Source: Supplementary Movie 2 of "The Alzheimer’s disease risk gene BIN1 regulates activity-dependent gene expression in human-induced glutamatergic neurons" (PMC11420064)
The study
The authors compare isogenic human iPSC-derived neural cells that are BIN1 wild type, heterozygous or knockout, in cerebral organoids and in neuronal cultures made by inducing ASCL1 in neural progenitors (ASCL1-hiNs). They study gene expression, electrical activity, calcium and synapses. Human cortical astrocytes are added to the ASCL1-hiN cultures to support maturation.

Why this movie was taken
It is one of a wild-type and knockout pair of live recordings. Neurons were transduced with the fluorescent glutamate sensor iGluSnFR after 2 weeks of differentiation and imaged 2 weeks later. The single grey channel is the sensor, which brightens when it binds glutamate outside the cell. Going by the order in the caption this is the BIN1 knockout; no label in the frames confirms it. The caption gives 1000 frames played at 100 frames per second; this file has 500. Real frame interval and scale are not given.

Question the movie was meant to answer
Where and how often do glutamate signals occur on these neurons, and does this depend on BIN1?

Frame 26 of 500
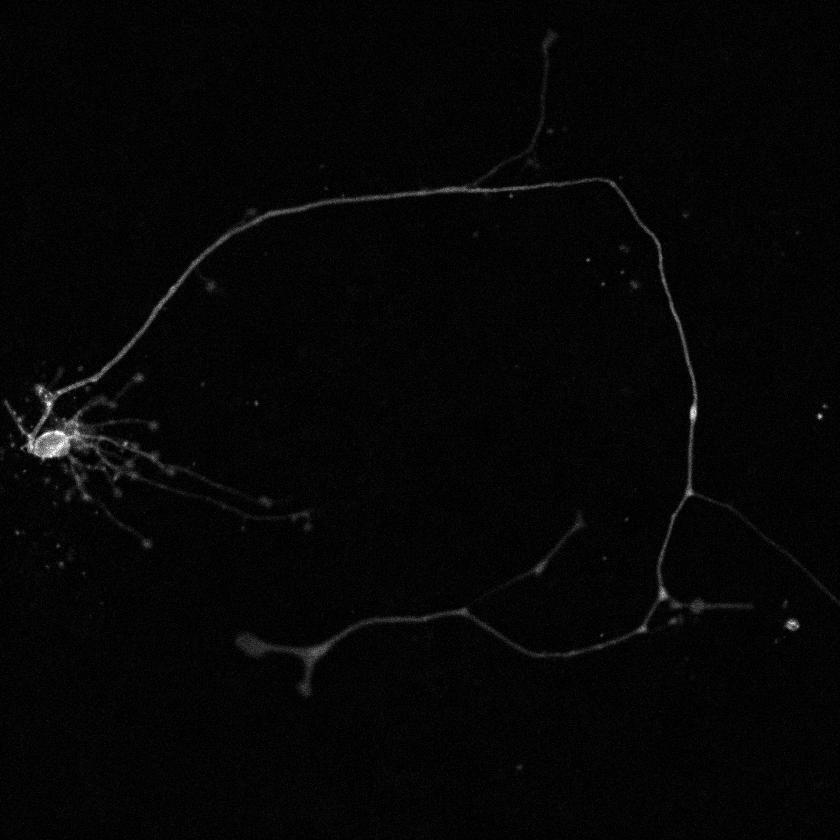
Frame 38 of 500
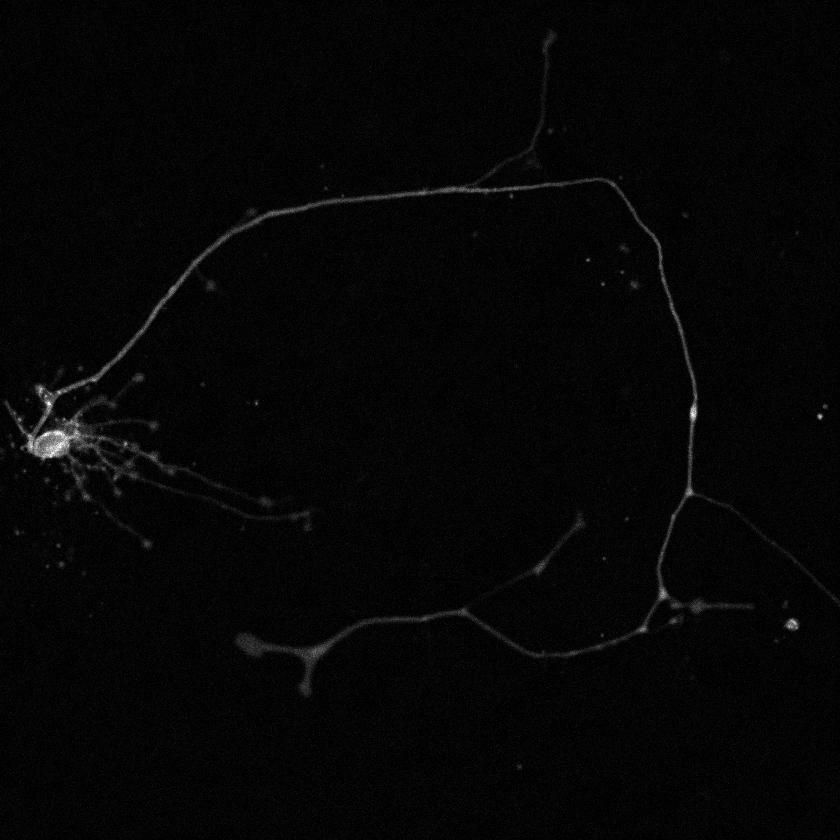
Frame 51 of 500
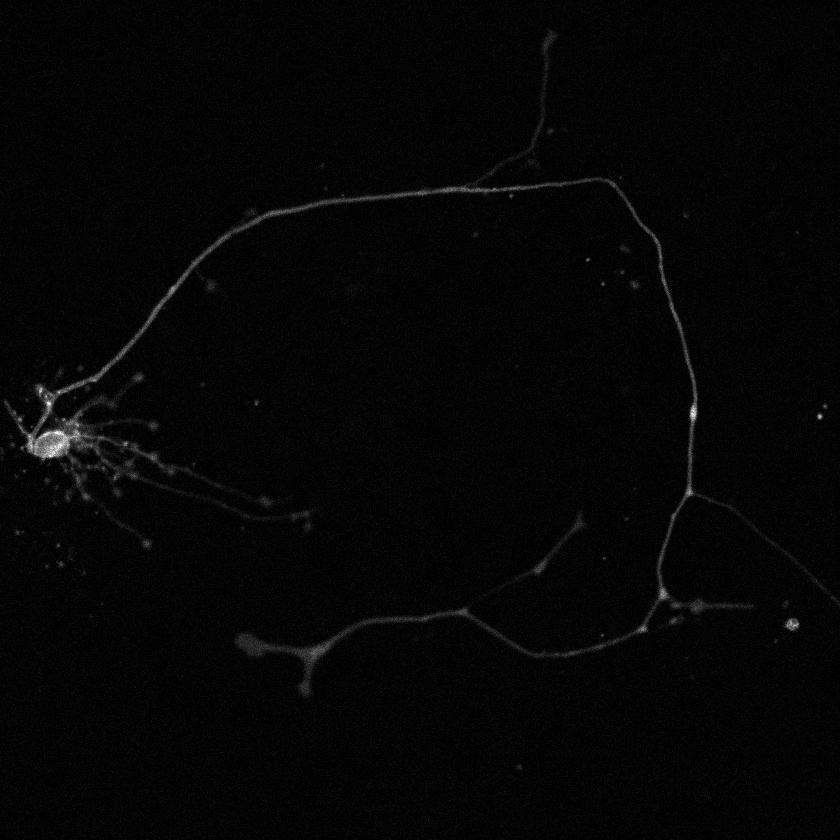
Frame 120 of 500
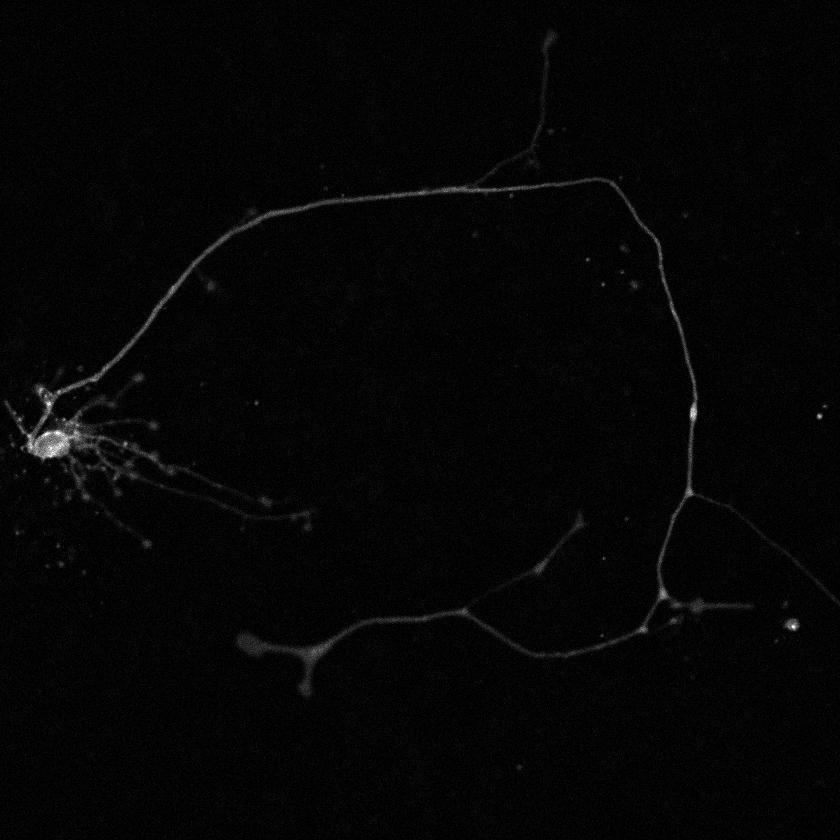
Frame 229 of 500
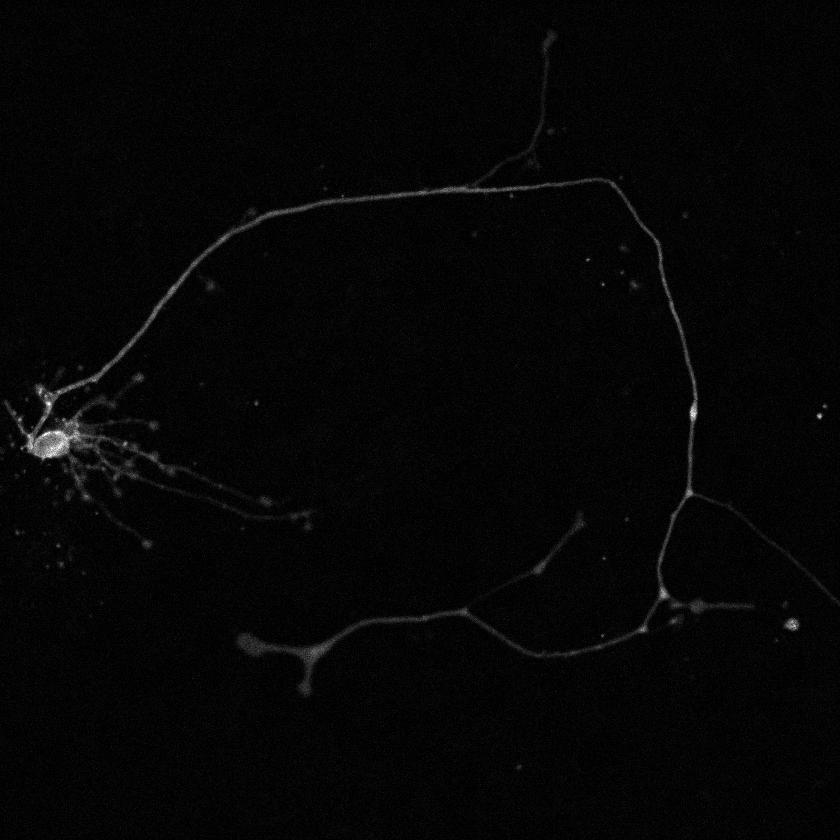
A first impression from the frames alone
A cell-wide glutamate rhythm that is regular without being clock-like. The sensor rises almost simultaneously over the whole cell ten times (peaks near frames 28, 83, 135, 188, 238, 284, 331, 387, 440 and 487). The kymograph shows the repeated bands through the soma. From established knowledge, a single synapse should light only a small patch, so a cell-wide wave implies many terminals firing together. The inference is that this lone cell reports bursts of an unlabelled network. The background emphasises where and how often signals occur, and here nearly all detectable signal is this shared rhythm, which could dominate any event-frequency comparison between genotypes. The mechanism depends on the missing frame interval. If playback were real time, the waves would recur about twice per second; with slower acquisition they would be slow network bursts.

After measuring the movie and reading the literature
A lone neuron reports its network's glutamate bursts
A glutamate sensor on one human neuron brightened over most of the cell ten times in 100 seconds, most likely because unlabelled neurons around it fired together, though no blocker was used to test this and only one such recording exists for each genotype.

What is untested comes first: no blocker, no glutamate-insensitive sensor, and no recording of neighbours in the same field. The waves are seen; their cause is inferred.

The neuron brightens ten times, by 8-13% against 0.4% noise. Single waves are individually detectable in 104-145 of 192 patches, against 0.1% at wave-free times. Nothing moves and the background is flat. Strength varies along the cell, from 15% on one axon segment to 5% just below it, and that map repeats (odd/even r=0.93). A lamp would not do this, although off-cell puncta also rise 3-5% and a small shared component of about 2% cannot be excluded.

The supplement supplies the missing time base, 200 ms per frame and 500 frames, so the period is 10.2 s. Intervals vary by 7%. The 0.56 s departure from a clock far exceeds the 0.06 s measurement error, so 'regular without being clock-like' is right.

The one wild-type glutamate movie repeats it: 11 waves, 8.4 s apart, though in fewer patches, 60-78 of 223. Both calcium movies show population waves, at slower intervals of 17-23 s. The authors' electrodes show wild-type bursts every 8-10 s. Elsewhere, electrodes and iGluSnFR together show glutamate rising with each burst (PMC8153059), and blockers suppress similar rhythms (PMC6157837). Network bursts are thus the likeliest cause, about 80%.

The reader's second point, that the rhythm may dominate genotype comparisons, is plausible but not shown. The median event count of about 7 at 4 weeks resembles 10-11 waves, yet the same figure's whiskers reach 50-75 and outliers exceed 100, and no iGluSnFR event definition was found. Local events could be missed here: only 38% of small three-frame test events were recovered.

A tension remains. The paper reports randomly distributed KO spikes with no periodic peak, while the presumed KO glutamate movie is as regular as the WT one. In the KO calcium movie 195 of 275 cells joined at least half the waves, against 72 of 290 in WT. But this is one field per genotype and sensor, perhaps chosen, with the KO label taken from caption order, and arrays and imaging used different wells. It shows at most that a knockout culture can keep a rhythm, not that knockouts generally do.

Verdict: observation confirmed, explanation likely but untested, a new case of a known phenomenon.

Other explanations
1. Lamp, focus or stage cycle, about 3%. For: regular; off-cell puncta rise 3-5% (maybe labelled fragments). Against: response from 0.019 to 0.149 on one cell, no shift, flat background, irregular intervals, different period in WT. A ~2% shared component is not excluded.
2. Cell-intrinsic optical change (pH, volume) tied to the cell's own bursts, about 8%. For: all compartments rise; no insensitive sensor. Against: sharp step along one axon (0.149 to 0.049) and repeatable map. Not excluded.
3. Astrocytic release as the source, about 5%. For: astrocytes present; events last 2 s. Against: 20-80% rise in 0.4-0.7 s in every compartment, lags near 0.1 s. Slow uptake may still shape duration.
4. Autaptic release by this cell alone, about 4%. For: only labelled cell in view. Against: dense active cultures in both calcium movies.

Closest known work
Nearest: PMC8153059 (opened, passages), MEA with astrocytic iGluSnFR in mouse cortical cultures; glutamate rises with each synchronous burst and falls back (decay about 0.26 s). Same phenomenon; differs in sensor cell, species, faster decay. PMC6157837 (opened, passages), neuronal and astrocytic iGluSnFR in Mecp2-null slices; repetitive synchronous transients in phase with AP bursts, intervals about 10-13 s in some experiments, suppressed by sodium-channel and AMPA block. PMC7581002 (opened, passages), synchronous calcium in human iPSC spheroids, abolished by TTX; no glutamate sensor. PMC11420064 (source, passages), WT 8-10 s bursts. PMC7392604 (abstract only), BIN1 overexpression. Left as new: the rhythm seen on single human induced neurons with a neuronal sensor, and its presence in 1 of 1 presumed BIN1-knockout recording.

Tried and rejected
Lamp or focus cycle. Travelling wave: lags too small to resolve at 5 Hz. Genotype effect on period or regularity: one field each, no claim. Off-cell puncta and debris as negative controls: puncta rise 3-5%, debris too noisy. Local events apart from waves: 1 found, low recall for small brief ones. Real-time playback: refuted by Methods. 'Over 90% of the cell in each wave': narrowed, since single waves pass z>3 in 104-145 of 192 tiles. Calcium participation as a detection-threshold effect: difference remains at absolute thresholds 0.05, 0.1, 0.2 and at 4, 6, 8 SD.

